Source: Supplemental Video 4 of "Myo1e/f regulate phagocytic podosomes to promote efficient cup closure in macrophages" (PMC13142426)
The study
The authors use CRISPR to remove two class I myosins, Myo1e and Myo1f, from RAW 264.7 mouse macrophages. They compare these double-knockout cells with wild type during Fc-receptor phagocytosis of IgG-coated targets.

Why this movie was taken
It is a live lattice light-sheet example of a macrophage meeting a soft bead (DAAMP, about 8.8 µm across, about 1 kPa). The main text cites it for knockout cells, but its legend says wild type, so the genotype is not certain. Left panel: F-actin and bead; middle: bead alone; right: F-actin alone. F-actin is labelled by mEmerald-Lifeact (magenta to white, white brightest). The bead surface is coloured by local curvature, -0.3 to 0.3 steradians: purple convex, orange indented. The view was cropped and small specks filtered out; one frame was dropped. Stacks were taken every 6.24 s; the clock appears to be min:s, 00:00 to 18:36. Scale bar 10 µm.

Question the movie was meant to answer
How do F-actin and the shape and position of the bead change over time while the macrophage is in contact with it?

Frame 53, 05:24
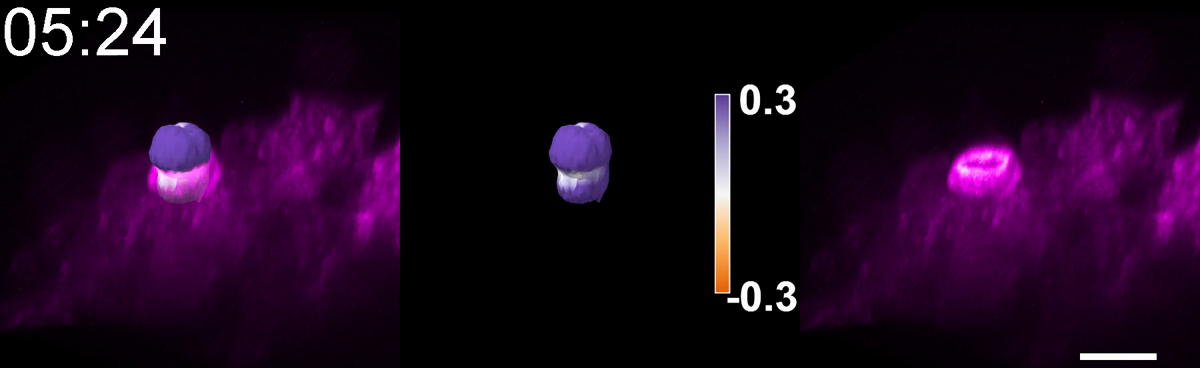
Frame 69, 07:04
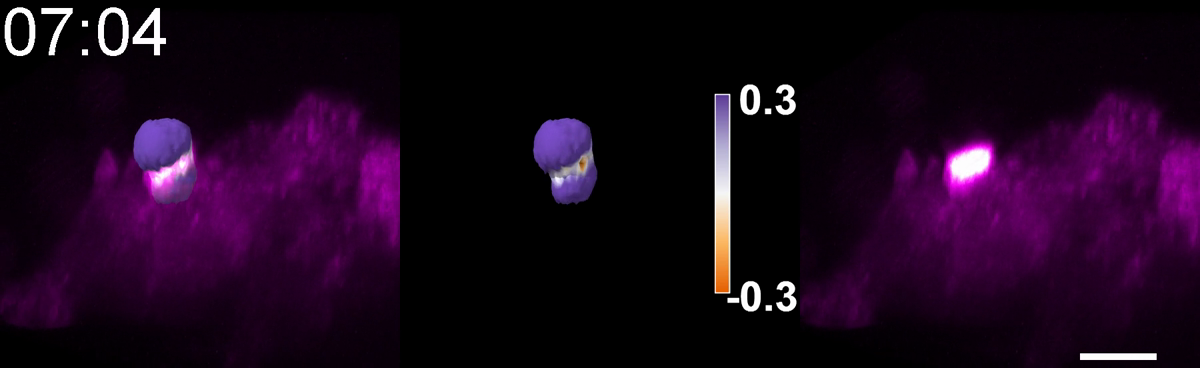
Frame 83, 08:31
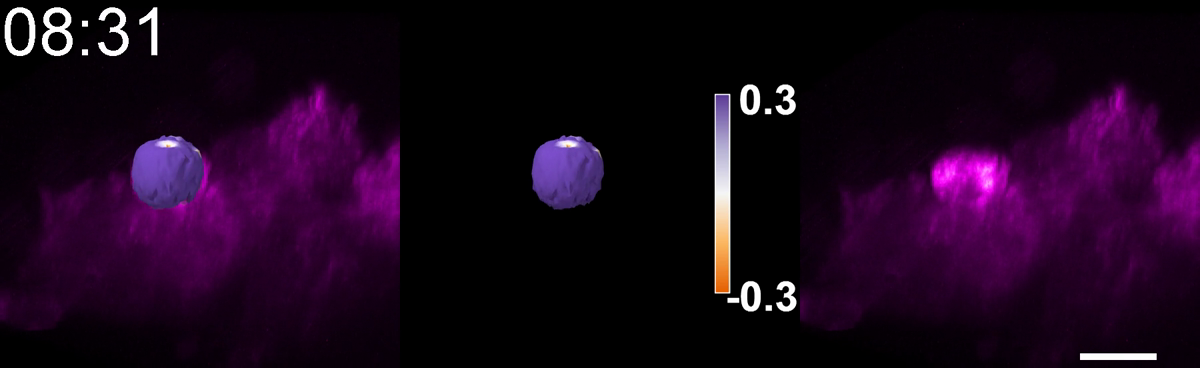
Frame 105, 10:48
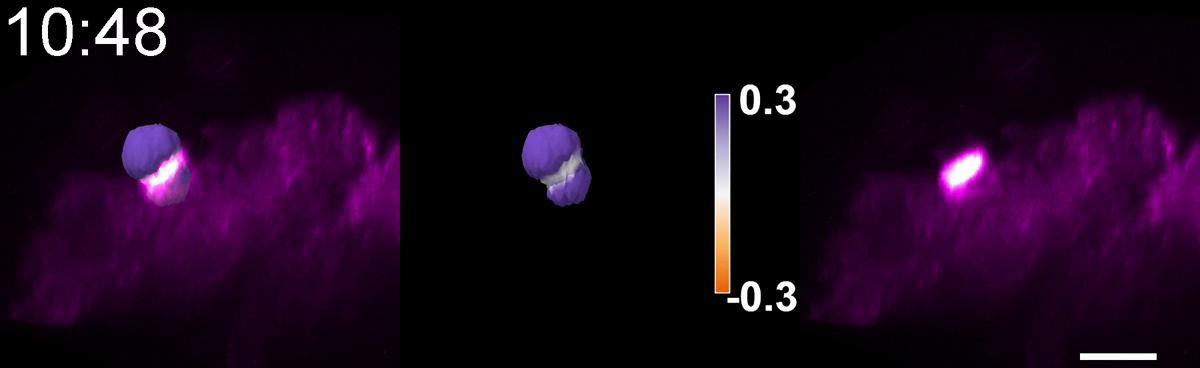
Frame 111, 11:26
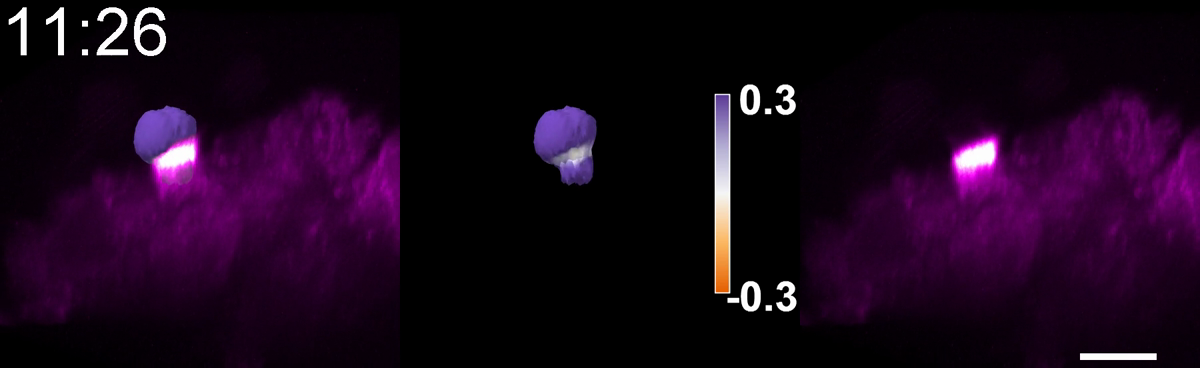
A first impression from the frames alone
One macrophage squeezes out the same bead twice, re-grips it each time, and retains it on the third attempt. Seen: an actin ring pinches the bead into two lobes (07:04, 10:48). The bead springs back to a near-round shape on top of an actin knot (07:54, 11:38). A new collar forms (08:31, 12:35), and a third cup arches over the pole (13:43) with no further release. Known: one-off squeezing and release fits models in which ring force points outward before half engulfment. Inference: failure resets the cup without ending the encounter, so a soft target may be handled by repeated trials. Endpoint scoring would count this cell simply as a success and miss two failures. The genotype is uncertain, so this cannot be assigned to Myo1e/f.

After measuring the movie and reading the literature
Macrophage squeezes out bead twice, then swallows it
One macrophage pinches a soft bead and squeezes it back out twice, grips it again each time, and then swallows it; the authors already show and describe this same sequence, and what makes the last attempt succeed is not settled.

Tests that failed or could not be run come first. The idea that ring height decides the outcome does not hold across movies: in wild-type Video 3 a dumbbell ring at 0.38-0.45 of bead height ends with the bead going in, although the two failures here sat at similar heights. Cause, stiffness dependence and genotype effects cannot be tested with one main cell.

What is seen is clear. In one cell, an actin ring pinches one soft bead into two lobes (waist 0.60 and then 0.52 of maximum width). Twice the bead springs out, round, onto an actin knot; the second time height falls from 81 to 65 px within 6 s. Both times the knot fades, the bead sinks and a new cup opens. At the third attempt the actin rim climbs from 0.27 to 1.00 of bead height between frames 124 and 135, caps the pole, and the bead stays in. The outline is continuous through all 180 frames, with a second bead touching it only at frame 41.

Elastic popping explains the expulsions well. After the first release apparent volume returns to 1.02 of the start. After the second it reaches only 0.79 by frame 121; fading, thresholding or a small bite could each contribute. There is no volume drop at the moment of release, so wholesale cutting is unlikely.

Elsewhere, the knockout cell of Video 2 pinches, recoils and re-forms its cup, without uptake. Neither wild-type movie shows a dumbbell expulsion (0 of 2). But one of them, Video 3, shows a weaker abortive cycle: the ring tightens, the bead lifts, actin fades, and a second cup succeeds. This sits uneasily with the text's statement that recession and retry were not observed in wild type, but without a dumbbell it may be normal fluctuation.

The main finding is not new. Supplemental Fig. 3 shows this very cell with the constrictions and final success marked, and its legend describes repeated failed attempts, sliding back and later uptake. The text says such cycles could occur several times before internalisation, and Fig. 5 plots them in another cell. Vorselen et al. reported popping in about 24% of soft-bead events and sudden completion as well. The figure and text call this cell double knockout; the wild-type label on the video is probably a slip.

One caveat on counting: frame 1 already looks like a post-release state, so two expulsions may be an undercount; a first-contact rosette could look the same.

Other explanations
1. Change of view, bead never left: about 0.02. Against: surrounding cell features hold their place and actin moves from mid-bead to beneath it.
2. Bead replacement: about 0.02. Against: continuous outline; only frame 41 has a visitor.
3. The lower lobe was cut off: about 0.03 for release 1; a partial bite at release 2 about 0.15. For: apparent volume stays low afterwards (0.79) and specks were filtered out. Against: no volume drop across frames 111-112 (0.70 to 0.70-0.74); authors say DAAMPs self-heal and such attempts failed.
4. Success came because the bead looked smaller, or from another change (adhesion, actin level), not from rim position: about 0.45 together. For: the Video 3 counterexample and the lower volume. Cannot be separated here.

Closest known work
Nearest: PMC13142426 (source, passages, figures and supplement opened): the same cell and sequence, described. Left as new: only the possible expulsion before the recording and a mild reset in its WT Video 3.
PMC8585483 (Vorselen 2021, passages opened): same cells, 1.4 kPa DAAMPs; dumbbell then sudden release in about 24% of events, elastic recovery, about 1% at 6.5 kPa. It also reports sudden completion from a dumbbell, like Video 3 here. The passages read do not describe repeated release and regrip of one bead ending in uptake.
PMC12873970 (Sadhukhan 2026, passages opened): simulation in which soft targets are bitten, pushed or engulfed by rigidity; no retries in passages read.
PMC3022777: search result only, not opened; related theme.

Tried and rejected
Bead swap, view change and splicing: rejected. Ring height as a general predictor: tested in Videos 1 and 3 and not upheld. The waist finder in a check locked on to bead edges and occlusion in both movies, so its waist values are discarded; only the ring heights and bead edges are used. Video 3 bead area could not be tracked when beads overlapped (zeros). Late bead shrinkage as biology: set aside, threshold and fading unchecked. Dim third ring as weak contraction: set aside, Lifeact fades. Five literature searches gave no separate report of repeated retries on one bead.

